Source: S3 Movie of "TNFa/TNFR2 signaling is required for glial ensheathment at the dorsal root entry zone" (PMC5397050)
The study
The authors film living, anaesthetised zebrafish embryos to see how the first (pioneer) axons of dorsal root ganglion (DRG) neurons and their glia build the connection to the spinal cord, and test the part played by the cytokine TNFa.

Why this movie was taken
To follow a tnfa reporter in a DRG neuron during the period when pioneer axons navigate to the spinal cord. Tg(tnfa:gfp);Tg(sox10:mrfp) embryo, excerpt from a 24 h spinning disc confocal recording, 48 to 72 hours post fertilization. No treatment is stated. Left: tnfa:gfp (GFP driven by tnfa regulatory sequences). Middle: sox10:mrfp (sox10-lineage cells; DRG neurons express it transiently, so the axon can be seen). Right: merge, GFP green, RFP red. Added marks: blue square, growth cone; red dot (white in the merge), DRG neuron being measured. One frame every 5 min; printed clock in h:min, 00:00 to 20:55. No scale bar is visible in the frames supplied.

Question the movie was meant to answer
Does tnfa reporter signal in the marked DRG neuron change over the recording, and if so, when relative to the behaviour of its axon?

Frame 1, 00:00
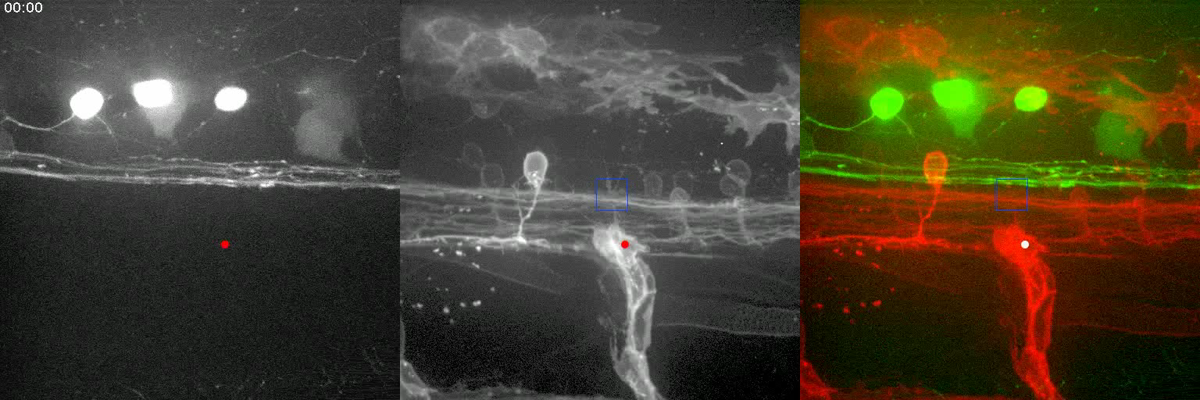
The system is the dorsal root entry zone, where sensory neurons outside the spinal cord wire into it. DRG neurons and their glia arise from neural crest. A DRG neuron sends a pioneer axon dorsally, and its growth cone must find the cord's edge, cross it and join the longitudinal sensory tracts, while glia associate with the growing root. TNFa is usually thought of as an inflammatory cytokine; here the test is whether the neuron itself switches on tnfa, and at what stage of navigation.

At about 48 hpf, sox10:mrfp marks the ganglion as a compact cluster atop a column of crest-derived cells, probably Schwann cells along the nerve running ventrally. A faint, thin process rises from the ganglion toward the boxed growth cone, so the pioneer axon has apparently already set out. The sox10-positive longitudinal fibres and the stalked cell nearby probably belong to the spinal cord.

The marked neuron shows no tnfa:gfp above background. The reporter is clearly working, because large dorsal cells, probably Rohon-Beard sensory neurons, and longitudinal axons shine strongly. The neuron therefore starts with little or no accumulated reporter. Because GFP must be made and mature, any later rise will lag behind promoter activation, and stable GFP will report shutdown poorly.

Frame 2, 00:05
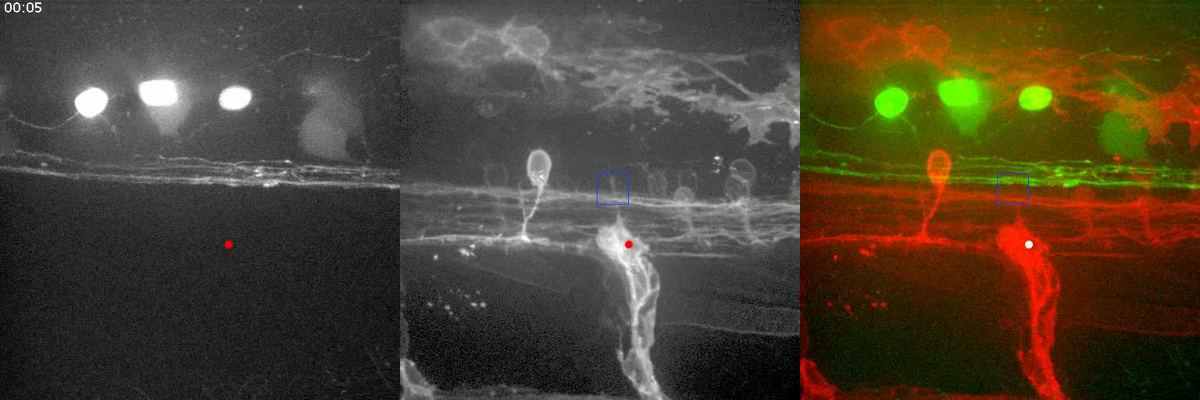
The pioneer axon is still exploring near its dorsal target, and the DRG neuron has not visibly switched on tnfa. The axon's sox10:mrfp-positive base stands out more clearly above the ganglion, and the growth cone mark sits slightly more dorsal relative to the soma, now overlapping the tnfa:gfp longitudinal axons. That would fit a small advance, or filopodia probing the edge of the cord as actin polymerises and retracts, but one step of a hand-placed mark cannot separate growth from a slight focus change. Overlap in projection also does not show that the axon has entered the cord or joined those fibres.

The marked soma remains at background for tnfa:gfp, while the presumed Rohon-Beard cells stay bright. Five minutes is too short for newly transcribed GFP to accumulate and mature, so this mainly confirms the low baseline: the axon is extended and active before detectable reporter appears in its cell body.

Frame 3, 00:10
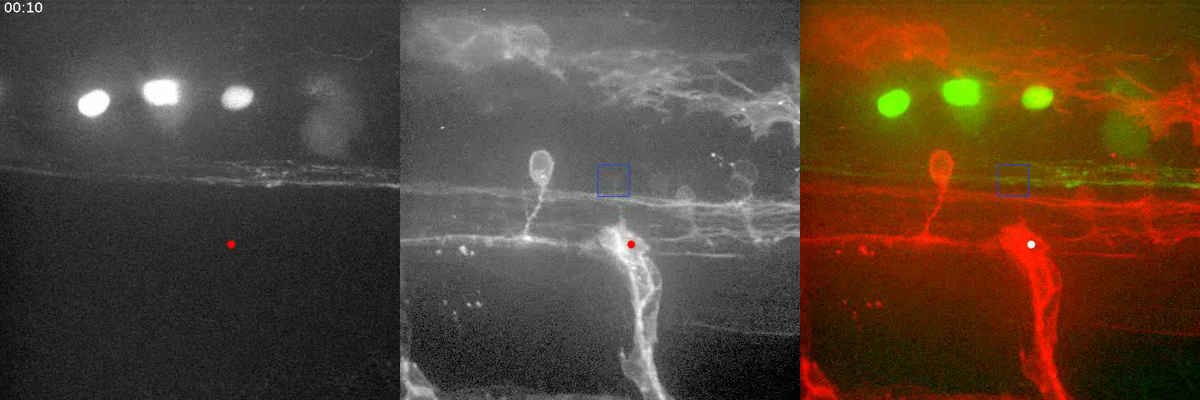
The pioneer axon is probably still extending dorsally, with no sign yet that its DRG neuron has turned on tnfa. The growth cone mark has moved dorsally again while the soma stays level, and two steps in the same direction favour slow advance over random placement. The growth cone itself is barely resolved, though, and only a thin sox10:mrfp process is visible above the ganglion, so neither cord entry nor a pause can be called.

The tnfa:gfp longitudinal axons and one presumed Rohon-Beard soma look dimmer, but this is not tnfa shutting off: stable GFP would not disappear in five minutes, and several sox10-positive cord cells and fibres fade at the same time, as expected if the imaged depth shifted. The marked soma remains at background. That shift slightly weakens this time point as a negative, but the sox10-positive ganglion is still clearly in view, so strong reporter there should have been detectable.

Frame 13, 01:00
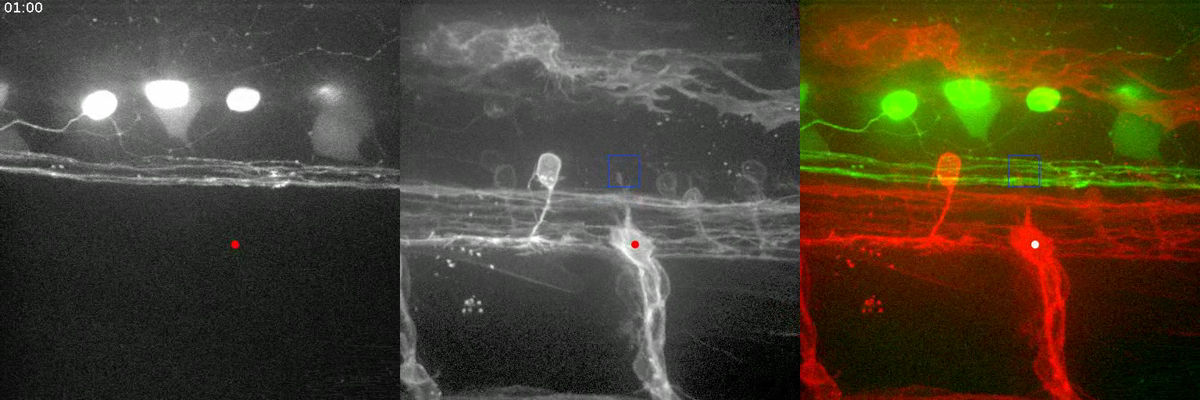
The pioneer axon seems to have reached its dorsal target and largely stopped advancing, while its DRG neuron still shows no sign of tnfa activation. The growth cone mark rose and dipped slightly until about 00:35, then held nearly level relative to the soma, so the slow advance suggested earlier has not continued. A faint sox10:mrfp patch within the mark and a sharper axon base above the ganglion fit a stationary growth cone sampling the cord's edge, probably by turning over actin protrusions while adhesion and guidance signals settle entry. The frames resolve neither a crossing nor a turn into the longitudinal tract.

The tnfa:gfp longitudinal axons and fine processes of the presumed Rohon-Beard cells reappear together with faint sox10-positive cord cells, so this is mainly recovered focus, not tnfa induction. Against that clearer view the marked soma remains at background, a stronger negative than at 00:10, although promoter activity begun within the past hour could still be hidden by GFP maturation.

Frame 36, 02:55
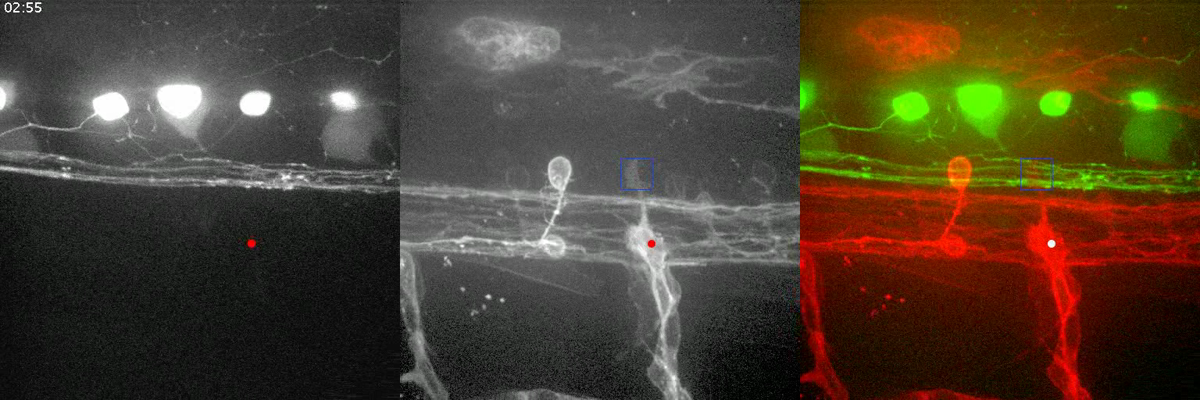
The pioneer axon has not settled: its growth cone pulled back toward the ganglion, then returned to the cord's edge and spread. Between 01:00 and 01:40 the growth cone mark moved ventrally relative to the soma, losing about a quarter of its distance. By 02:00 it was back near its earlier dorsal position, and it then held roughly there, with a broader sox10:mrfp patch at the tip from 02:15. My 01:00 reading of an axon that had largely stopped was therefore premature.

Such a cycle fits a growth cone that fails to gain firm adhesion, retracts by actomyosin contraction, then rebuilds its actin-rich leading edge. The wider tip probably means more contact with the cord surface, but entry is not resolved.

The marked soma still lacks tnfa:gfp above background while the presumed Rohon-Beard cells stay bright. With nearly three hours now elapsed, GFP maturation alone is a weaker excuse, so this exploration evidently precedes any strong tnfa induction.

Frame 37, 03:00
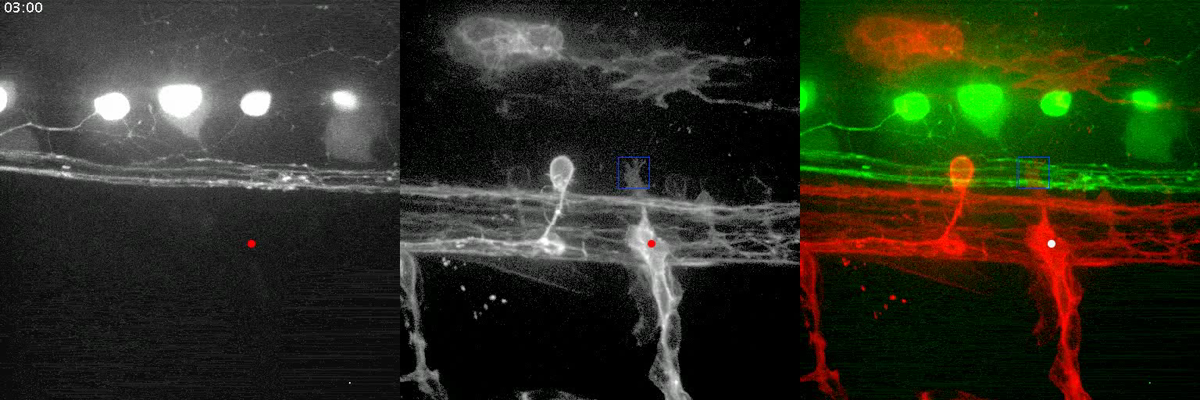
The pioneer growth cone is actively probing at its dorsal position: the diffuse sox10:mrfp patch at 02:55 now resolves into a hand-like tip with several short, finger-like projections on a narrower stem. These are probably filopodia, in which bundled actin pushes out the membrane while adhesions test the cord surface. The sox10:mrfp background has dropped sharply, so some fingers may have been hidden before rather than newly formed. The growth cone has barely moved relative to the soma, so this is local exploration without net advance, and entry into the cord is still unproven. This supports the earlier reading of a spread, engaged growth cone.

Fine branches on the neighbouring sox10-positive cord cell's longitudinal process also changed shape, though focus may contribute.

The marked soma still has no distinct tnfa:gfp signal, despite a slightly raised background in that channel. Filopodial probing is therefore under way without detectable tnfa reporter in this neuron.

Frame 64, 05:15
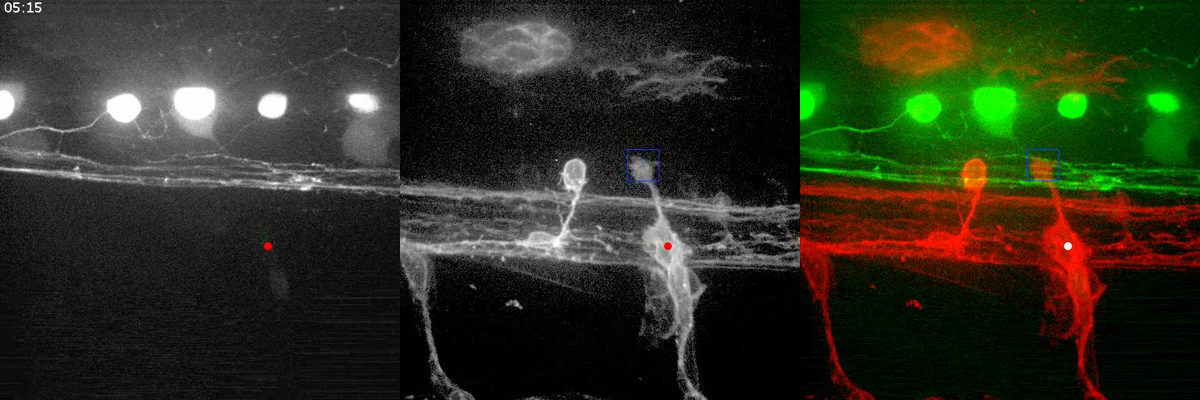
The pioneer axon is consolidating the path behind its growth cone while the tip stays near the cord's edge. From about 03:45 the sox10:mrfp shaft between ganglion and tip becomes stronger and more continuous, and by 04:50–05:15 the fingered tip has become a compact, brighter club. The likely cause is microtubules and membrane filling the shaft and growth cone as filopodia are withdrawn or folded together, though better focus could add to the brightness. The tip gains only a little distance from the soma, so the advance is slow, and neither cord entry nor a turn into the longitudinal tract is shown.

Around the nerve below the ganglion, sox10-positive sheets keep changing shape, probably glia extending lamellae.

The marked soma still lacks distinct tnfa:gfp. A faint elongated signal lies just ventral to it and becomes clearer by 05:15. It overlaps the nerve column, so it may belong to a neighbouring neuron or glial cell; it is not evidence of induction in the marked neuron.

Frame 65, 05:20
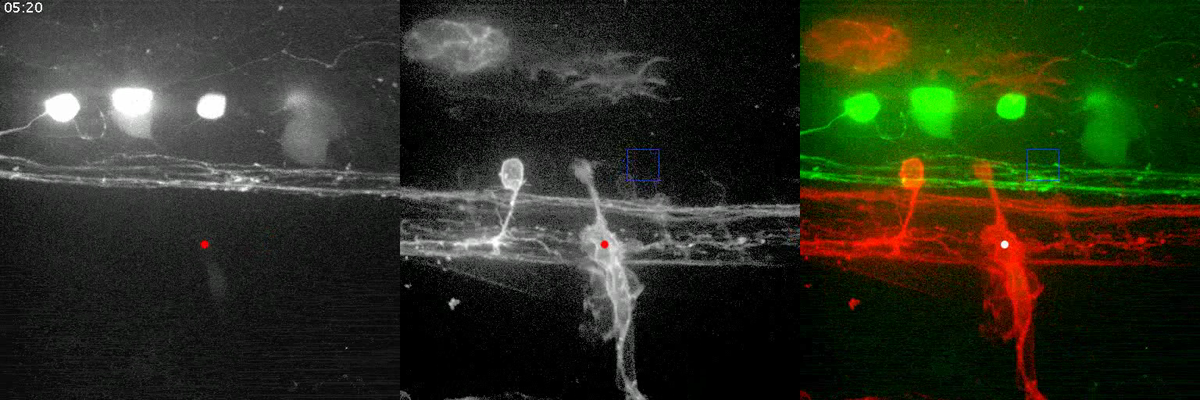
The pioneer axon made no clear dorsal advance in this interval: its growth cone remains a compact club on the same continuous sox10:mrfp shaft. It is not a simple blunt end, however. A short, thin spur, hinted at from about 05:10, points from the club along the line of the tnfa:gfp longitudinal fibres. It is probably a filopodium testing the longitudinal direction, although a single spur does not show a turn or entry.

The whole tissue shifted sideways together, including the presumed Rohon-Beard cells, cord cells, ganglion and nerve, so this is embryo or stage movement rather than cell migration. The growth cone mark did not follow and now sits over empty tissue, so its gap from the axon is not retraction.

The marked soma still has no distinct tnfa:gfp. The faint elongated signal ventral to it moved along with the nerve and kept its position relative to the soma, which supports a real tnfa:gfp-positive cell or process in or over the nerve, of unknown identity, rather than fixed camera background.

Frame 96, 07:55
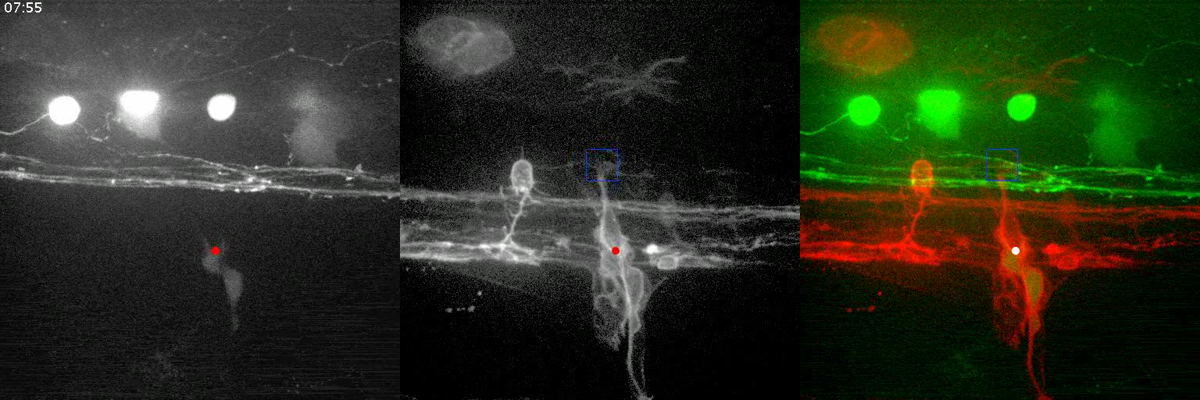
The pioneer axon branches along the spinal cord, and its DRG neuron becomes tnfa:gfp-positive over the same period. From about 05:40 the club widens on both sides, and by 06:05–06:25 it sends one arm each way along the longitudinal tract, forming a T. By about 07:00 one arm nearly reaches the stalked cell; the other is still lengthening at 07:45. The tip thins as the arms grow, probably because growth cone membrane and cytoskeleton pass into them. Related zebrafish work takes bifurcation after approach as the sign of cord entry (PMC6362287), so this axon has probably entered, although depth is not resolved here.

The marked soma's tnfa:gfp rises above noise at about 05:45, is clear by 06:15 and increases about fourfold from 05:55 to 07:55, while the longitudinal fibres hold nearly steady. Because GFP must mature, transcription probably began before the arms formed. The ventral signal, detectable since about 03:45, resolves into a second sox10:mrfp-outlined cell body, probably another DRG neuron.

Reporter onset and branching coincide; neither is shown to cause the other.

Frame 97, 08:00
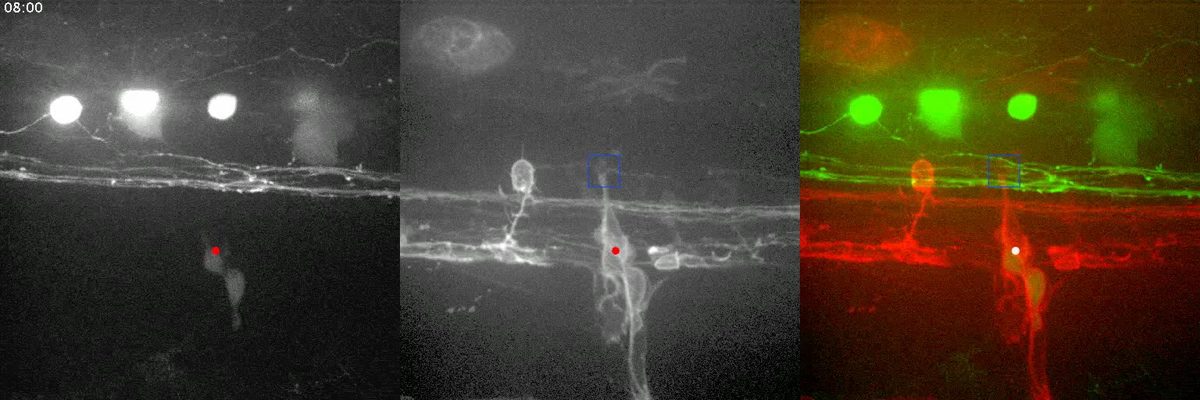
The pioneer axon keeps its branched form within the longitudinal tract, with no measurable growth in five minutes. Thin sox10:mrfp arms still leave the shaft in both directions, one toward the stalked cell and one the opposite way, and the knob at the top of the shaft is now the branch point rather than a probing tip. The sox10:mrfp background has risen sharply and hides the thinnest parts, so the fan that seemed to fold since 07:55 may only be masked. Persistence of both arms through this change supports a real, stable bifurcation.

The marked soma and the second cell body ventral to it keep their tnfa:gfp at about the same level, and by now the two are nearly equally bright. Persistence in the same outlines supports real expression, while five minutes is too short to measure further accumulation. The dorsal processes seen in tnfa:gfp at 07:55 are less distinct, so they remain tentative.

Next to the ganglion, a bright sox10-positive cell has become more elongated, with sharper curved processes nearby, probably from membrane remodelling, though focus may contribute.

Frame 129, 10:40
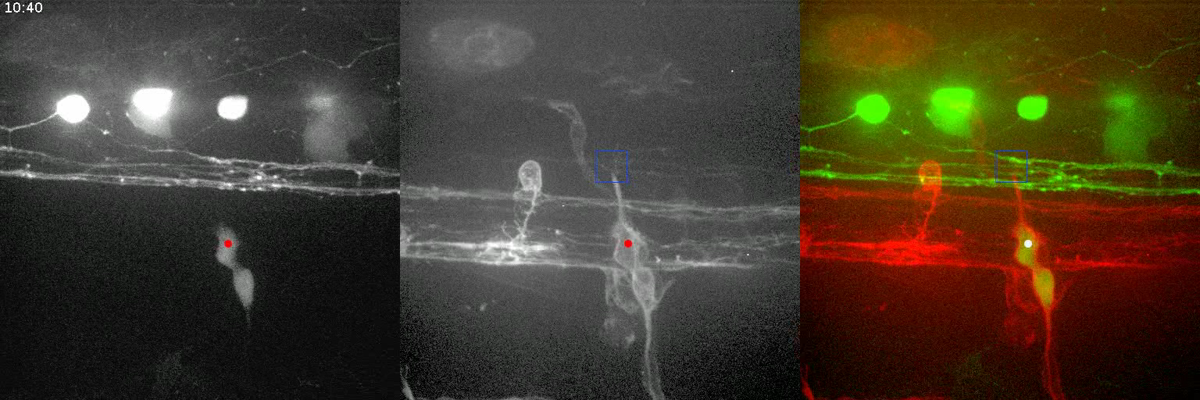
The marked DRG neuron roughly doubles its tnfa:gfp between 08:00 and 10:40, in step with the ventral neuron, while the longitudinal fibres do not brighten. That fits continued promoter activity, though stable GFP would also accumulate under modest, steady transcription. Its axon still ends in thin sox10:mrfp arms along the tract, now faint.

A tnfa:gfp-bright axon tip arrives along the tract from beyond the ganglion and passes the pioneer's branch point by about 10:40, so another neuron is adding its axon to the same bundle.

Beside the shaft, a sox10-positive cell appears as a sliver around 08:25–08:55, then lengthens dorsally past the tracts, its trailing end near the shaft where it meets the cord. It is probably an oligodendrocyte progenitor: such cells contact the entry zone and then move dorsally (PMC9207214).

Next to the nerve, a sox10-positive cell rounds up by 08:35, and at 09:00 a bright partition crosses it, leaving two compartments. This is probably a dividing glial cell. The bright cell beyond the ganglion is gone by 08:55.

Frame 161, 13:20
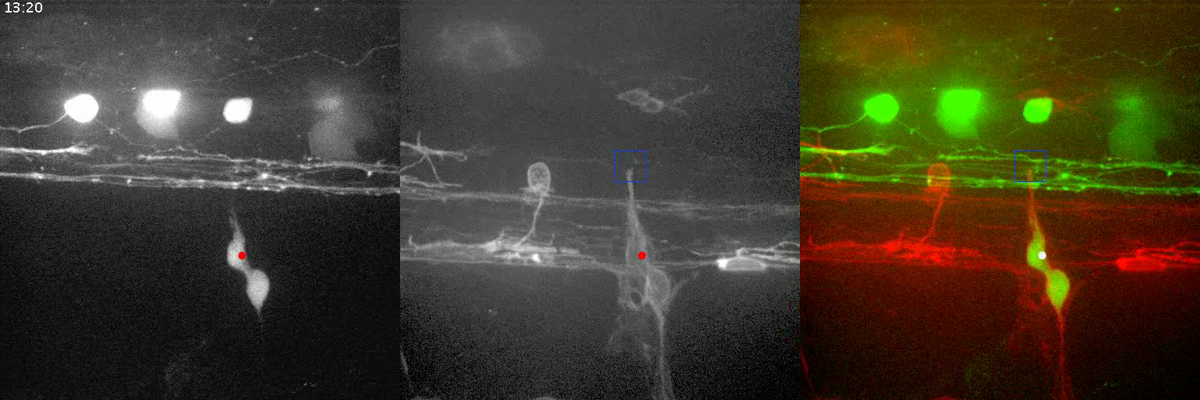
The marked DRG neuron keeps accumulating tnfa reporter after its pioneer axon has branched. Its tnfa:gfp rises about half again from 10:40 to 13:20 and fills the tapering axon base, and the ventral neuron brightens in parallel while the longitudinal fibres do not. That favours continued promoter activity over focus drift, and cytosolic GFP is probably spreading from soma into axon.

The knob at the branch point sits farther from the soma, partly because the soma mark has moved ventrally, and a thin sox10:mrfp line still runs from it past the stalked cell. The tnfa:gfp axon that arrived from beyond the ganglion extends past the branch point and then slows between it and the stalked cell.

The sox10-positive cell beside the shaft withdrew its trailing process by about 12:25, while the axon stayed put. It then turned longitudinally and shortened into a compact, branched cell among the Rohon-Beard somata. Ventrally, another sox10-positive cell extended branches past the ganglion from 11:35, and its body followed, moving away by 12:55. Both are probably oligodendrocyte progenitors.

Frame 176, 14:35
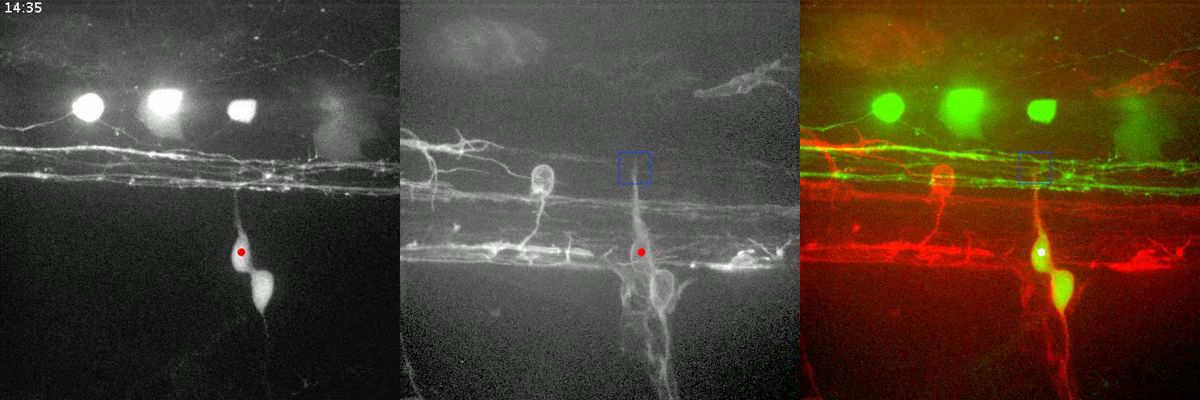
The branched pioneer axon holds its position, and its DRG neuron keeps strong tnfa reporter, slightly above the 13:20 level. Labelled axon now runs as a thin line almost to the longitudinal tracts, probably because cytosolic GFP is filling the existing sox10:mrfp shaft. The branch point becomes fainter in sox10:mrfp.

Within the dorsal tract, a separate tnfa:gfp-positive axon advances longitudinally. Its frayed growth cone, still short of the stalked cell at 13:20, passes above that cell by about 13:45–14:00, but has not yet reached the pioneer's branch point. Faint sox10:mrfp follows the same line behind its tip. Rohon-Beard neurons lack sox10 expression (PMC9207214), so this axon probably comes from another DRG neuron whose soma is out of view. It covers over half the pioneer's soma-to-branch-point distance per hour, probably by adhering to axons already laid down.

Sox10-positive branches remodel along the same tract, while the dorsal progenitor-like cell elongates and moves away. Finger-like protrusions come and go beside the stalked cell's foot, probably from glial membrane sampling the ventral tract.

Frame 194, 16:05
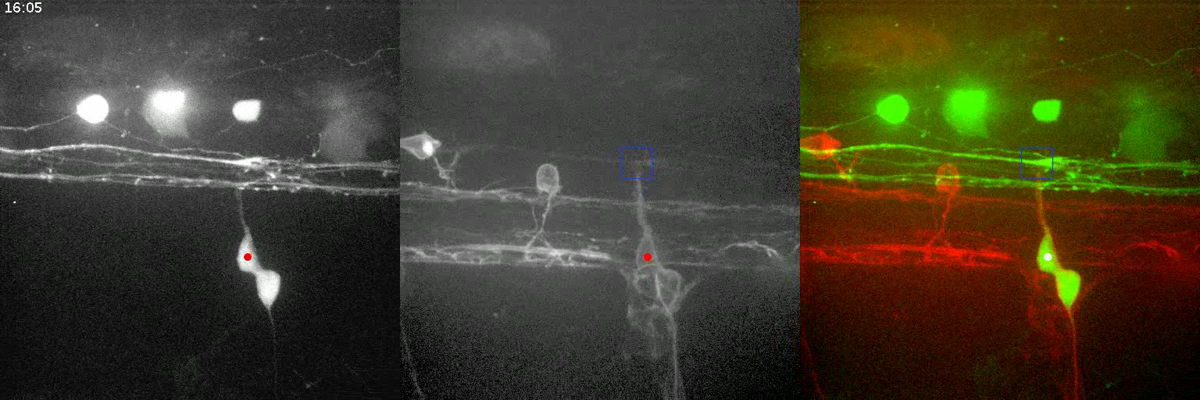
The marked DRG neuron still accumulates tnfa reporter: its tnfa:gfp rises by about a tenth from 14:35 to 16:05, and the ventral neuron's somewhat more, while the longitudinal fibres stay level and the Rohon-Beard somata tend to dim. Its pioneer branch point overlaps the dorsal tract and lies slightly farther from the soma mark; its arms can no longer be followed among the other fibres.

The separate tnfa:gfp-positive axon reaches the pioneer's branch point around 15:20 and by 16:05 forms a bright, frayed growth cone beside it, with sox10:mrfp now visible along the fibre behind. That brightening belongs to the longitudinal axon, not evidently to the pioneer; contact cannot be judged in projection.

Oligodendrocyte-lineage cells meanwhile sample axons. From about 14:45 a finger rises from the ventral tract, reaches the stalked cell's soma by 14:55 and has withdrawn by about 15:20, while the main stalk persists. A branched progenitor-like cell extends long processes by 15:20, then withdraws most, as expected if few contacts stabilise.

